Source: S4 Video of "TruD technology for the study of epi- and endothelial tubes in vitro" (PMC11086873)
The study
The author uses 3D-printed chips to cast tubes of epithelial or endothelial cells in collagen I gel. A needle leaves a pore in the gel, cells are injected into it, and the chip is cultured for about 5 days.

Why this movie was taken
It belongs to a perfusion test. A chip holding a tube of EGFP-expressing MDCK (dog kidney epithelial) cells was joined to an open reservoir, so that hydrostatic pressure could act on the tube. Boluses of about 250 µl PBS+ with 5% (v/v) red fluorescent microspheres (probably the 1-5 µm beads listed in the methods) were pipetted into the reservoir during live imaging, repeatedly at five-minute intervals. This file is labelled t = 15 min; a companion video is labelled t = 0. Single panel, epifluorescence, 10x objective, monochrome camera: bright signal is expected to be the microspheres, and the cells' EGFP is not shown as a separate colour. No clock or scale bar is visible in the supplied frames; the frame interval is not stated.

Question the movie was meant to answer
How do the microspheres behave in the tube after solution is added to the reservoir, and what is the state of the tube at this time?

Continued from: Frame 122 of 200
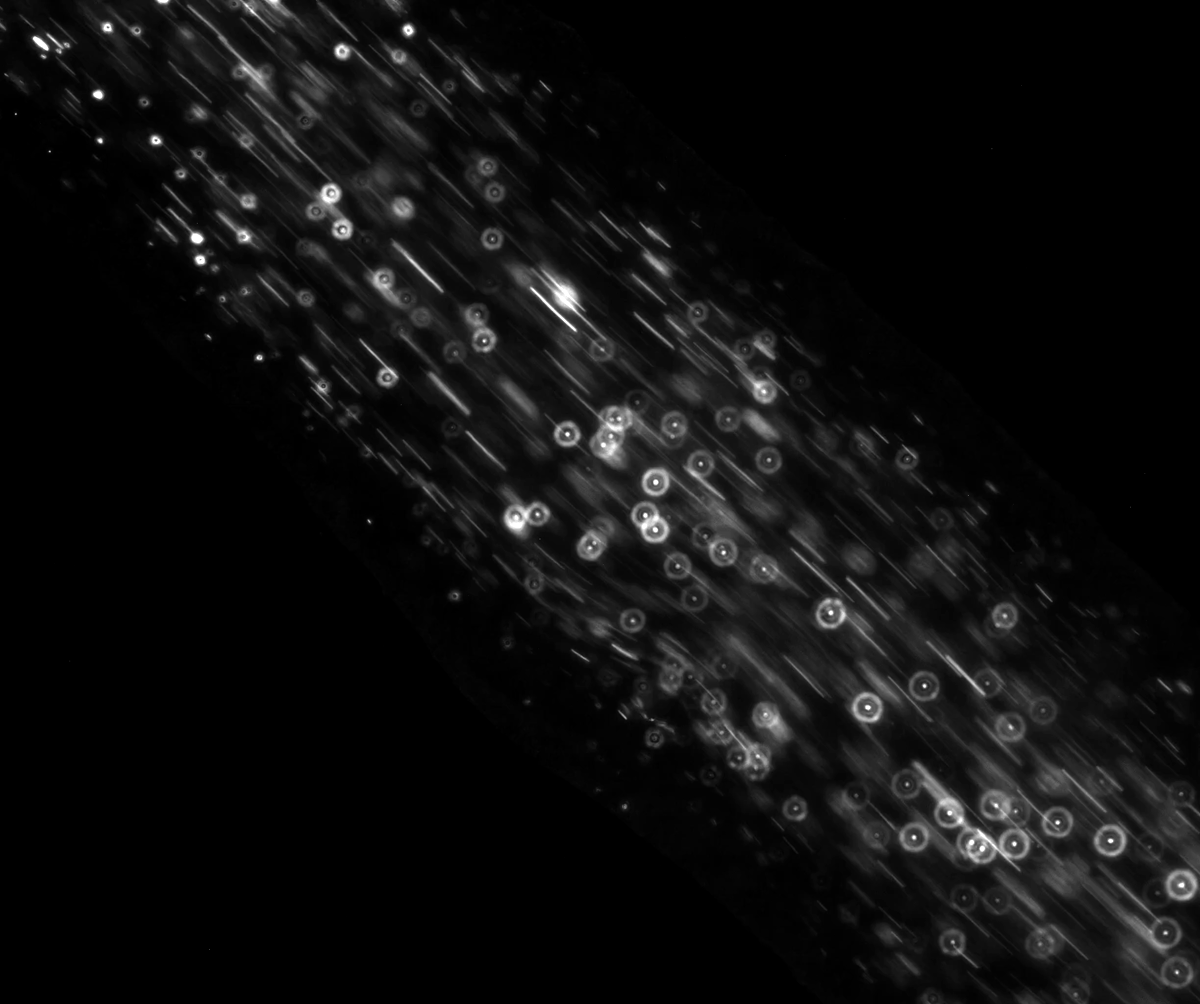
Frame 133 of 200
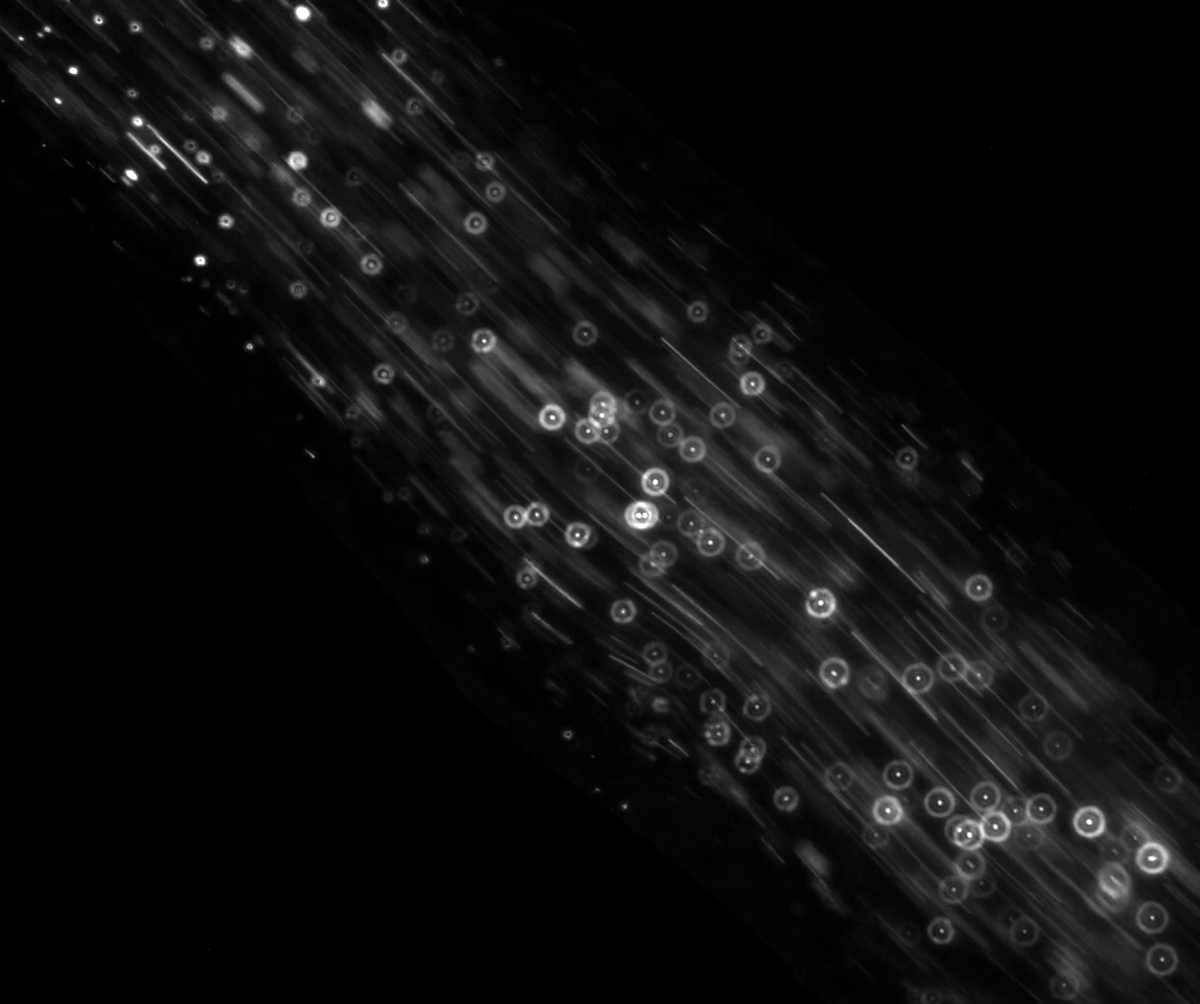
The epithelial lumen slows further and is then driven hard again, so the weakening in my last note was another trough rather than final draining. Bead streaks shorten to small dashes, then lengthen abruptly into long, faint tracks that persist to the end of the interval. Near-wall beads quicken with the surge and still travel toward the sharp-focus end, so forward pressure has probably returned, perhaps from pipetting or a rebound in the gel and tubing.

The bead that had drifted up against a fixed one now sits almost level with it, its ring overlapping its neighbour's, so it is slipping past rather than being captured. Elsewhere, a bead near the wall appears to leave its fixed neighbour as flow rises. The long-standing pair and several single beads still hold, showing that retention varies bead by bead.

Streaks again bend along the uneven side wall without visible lateral wall movement, and the lining shows no gross bead leak under this renewed load.

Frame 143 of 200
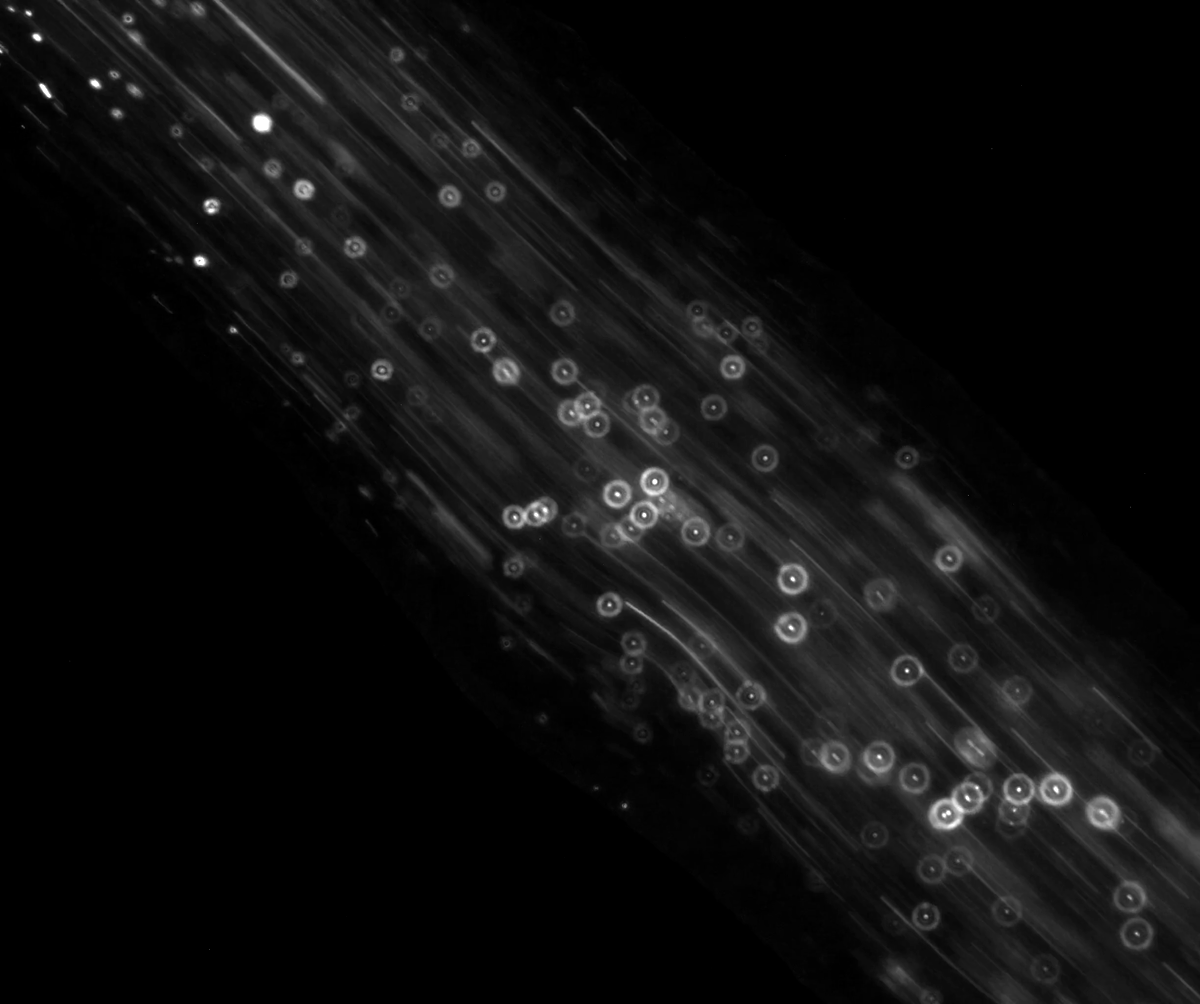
The epithelial lumen stays under strong forward flow, so the renewed surge has held. Bead streaks remain long and many lengthen into fainter, more continuous tracks, with no pause in the sampled frames. Several slow beads quicken, their centres stretching into short dashes.

The direction is now better supported: one faster, blurred bead can be followed overtaking a group of slower ones toward the sharp-focus end. It probably rides slightly farther from the lining, linking near-wall drift to faster fluid above, although the fastest streaks still cannot be tracked individually.

The bead overlapping its fixed neighbour has now cleared it, confirming that it slipped past rather than being captured. Another drifts up against the fixed pair near the uneven wall, without dislodging it; whether it will stick is unknown. Streaks curve smoothly along that wall, consistent with a bulge that steers the flow without blocking it. Fixed beads reveal no lateral wall movement, and no beads visibly spread into the collagen.

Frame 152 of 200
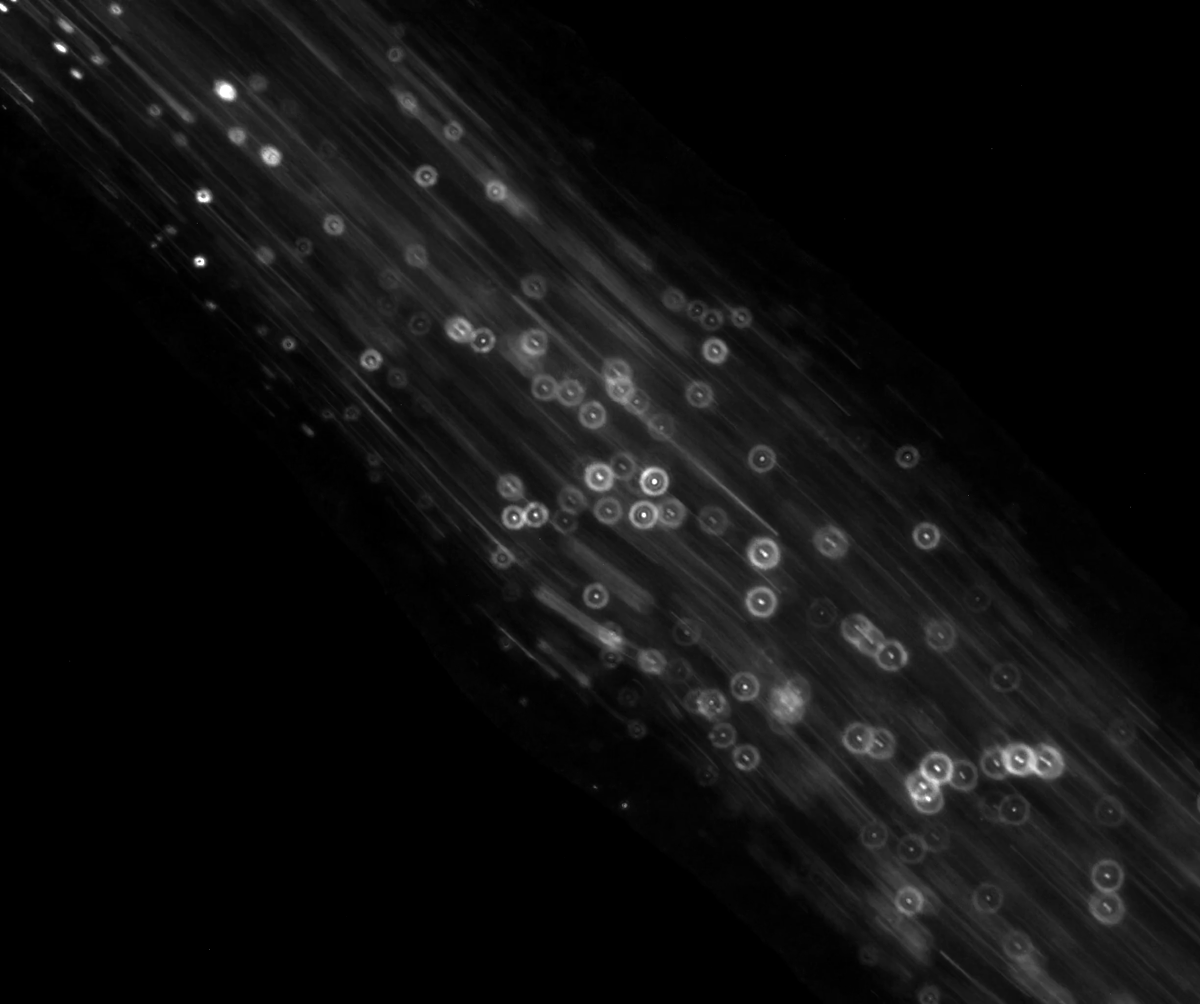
The epithelial lumen stays under strong forward flow, without a clear pause or surge: bead streaks remain long and the slower beads advance steadily toward the sharp-focus end. The driving pressure is therefore probably holding, although brief dips could be missed.

The depth gradient in speed is now clearer. One blurred, stretched bead (or close pair) catches a slower bead in the tube's interior, overlaps it and draws ahead, covering roughly seven times the distance. The slower bead keeps its pace, so the two probably travel at different heights, with the overtaker farther from the lining.

The bead that had drifted up against the fixed pair has slipped around it and moved on, so it did not stick. Another passes a fixed single bead the same way. The pair itself holds, so attachment remains bead-specific.

A lumpy, blurred signal now drifts near the uneven wall; it could be a bead aggregate or several beads overlapping. Fixed beads show no lateral wall shift, and no beads visibly enter the collagen.

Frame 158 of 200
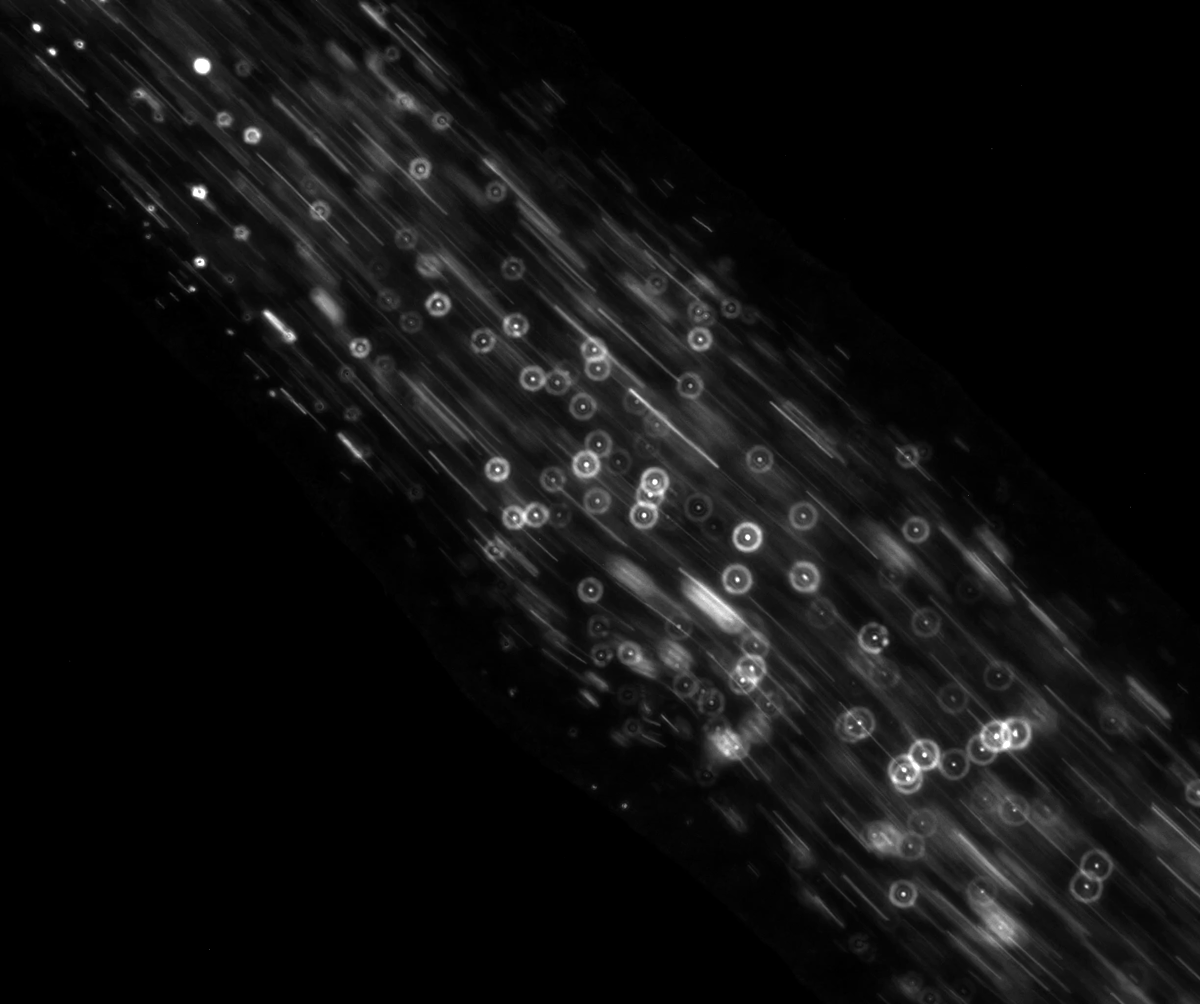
The flow through the epithelial lumen is weakening, so the steady pressure of the last two notes has not lasted. Bead streaks shorten into dashes, and near-wall beads take progressively smaller steps toward the sharp-focus end, their dashed centres contracting to dots. Fixed beads keep similar brightness, arguing against a shorter exposure. The driving pressure is probably falling, though earlier rebounds make final draining uncertain.

The slowdown helps confirm direction in faster fluid: a bright, blurred bead cluster can be followed toward the sharp-focus end, its steps shrinking as its smear shortens. It is probably out of focus and farther from the lining. It may be aggregated beads or beads on shed material; the frames cannot say.

The lumpy signal from my last note has resolved into separate rings, so it was probably overlapping beads. The long-standing pair holds, the wall shows no lateral shift, and no beads visibly spread into the collagen.

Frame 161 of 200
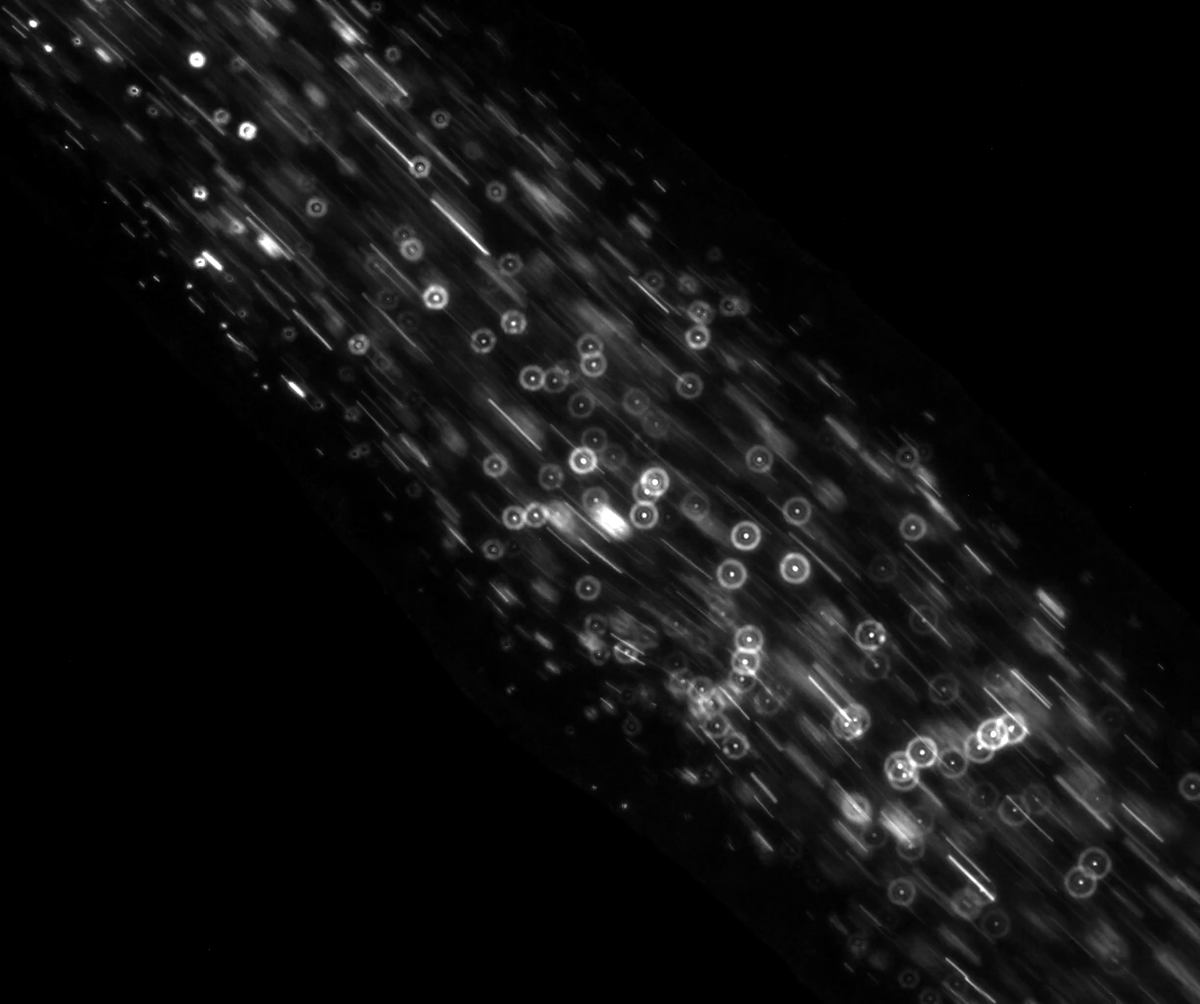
The epithelial lumen is still losing flow without yet stopping or reversing, and the direction of the faster stream can now be read bead by bead. Several sharp, bright beads leave a streak in each frame that begins where their previous streak ended, always toward the sharp-focus end. Exposure therefore probably fills most of the frame interval, making streak length a fair measure of speed. One such bead's streaks shorten by about a third, so the slowdown is real and these beads show no reversal. This corrects my earlier remark that the fastest streaks could not be tracked individually.

The blurred cluster and beads along the tube margin also take smaller steps, though the loss eases at the end. A falling reservoir pressure would slow all of them together; another rebound remains possible. The long-standing pair holds, the wall shows no lateral shift, and no beads visibly enter the collagen.

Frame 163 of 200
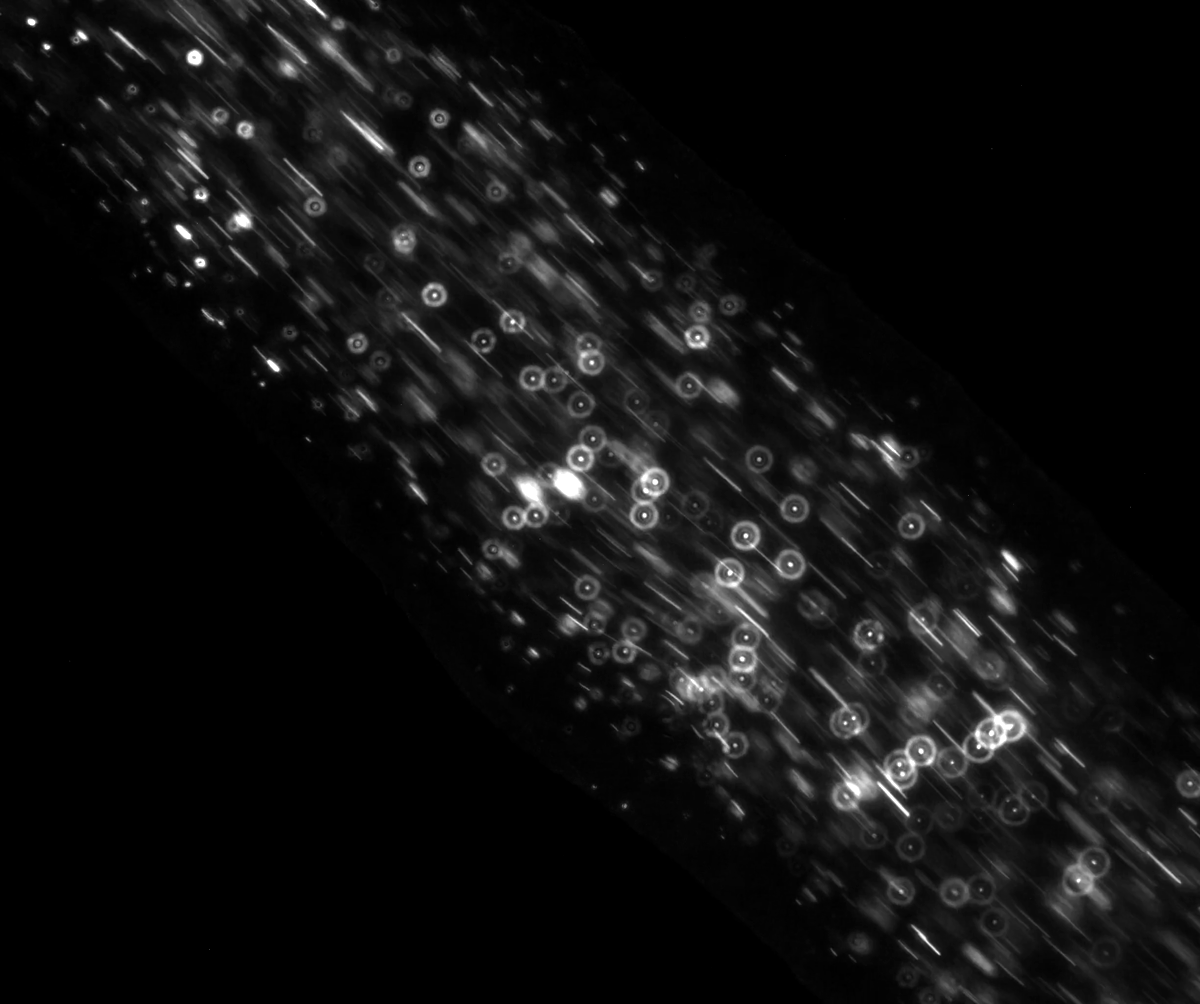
The epithelial lumen keeps losing flow without stopping or reversing, so the easing at the end of my last note was not the start of a rebound. Individual sharp beads can again be followed end to end toward the sharp-focus end, and their successive streaks shorten by roughly a quarter to a third over this short interval. The bright blurred cluster also takes a smaller second step. Similar slowing of separate particles fits a falling pressure difference along the whole tube better than a local obstruction, because viscous, laminar flow should follow the driving pressure almost at once.

The cluster is closing on a second blurred body ahead of it, which has just passed the edge of two fixed beads without dislodging them. The two bodies probably ride at different heights in the stream. The other fixed beads reveal no lateral wall shift, and no beads visibly enter the collagen, so the lining still shows no gross bead leak.

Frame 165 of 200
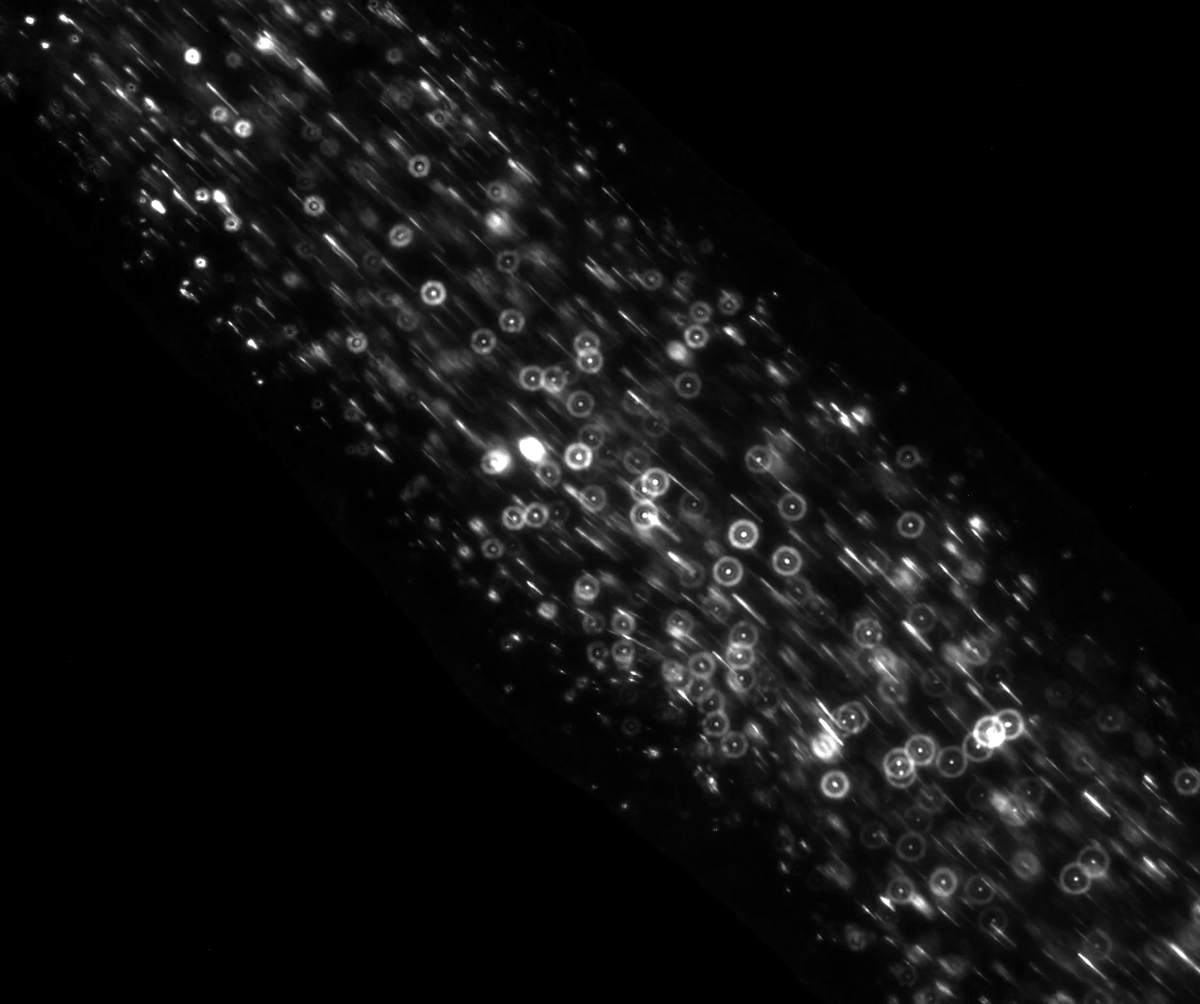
The lumen's flow brakes more abruptly than a steadily draining reservoir would predict. Bead streaks stay long at first, then many shorten, with a bright end toward the sharp-focus side and a faint tail behind. Since these beads are travelling that way, they probably slowed or nearly paused late in the exposure. Fixed beads keep similar brightness, so a shorter exposure is unlikely. A closely spaced sharp pair still advances, with little loss in frame-to-frame displacement but a shorter smear, which also suggests a late slowdown. A sudden drop in driving pressure would explain this; its source cannot be told.

The cluster and the blurred body ahead now travel at nearly the same pace, so my suggestion that they ride at different heights is weaker. The leading body passes over or beside a dim ringed bead. The long-standing fixed pair holds, the wall shows no lateral shift, and no beads visibly enter the collagen.

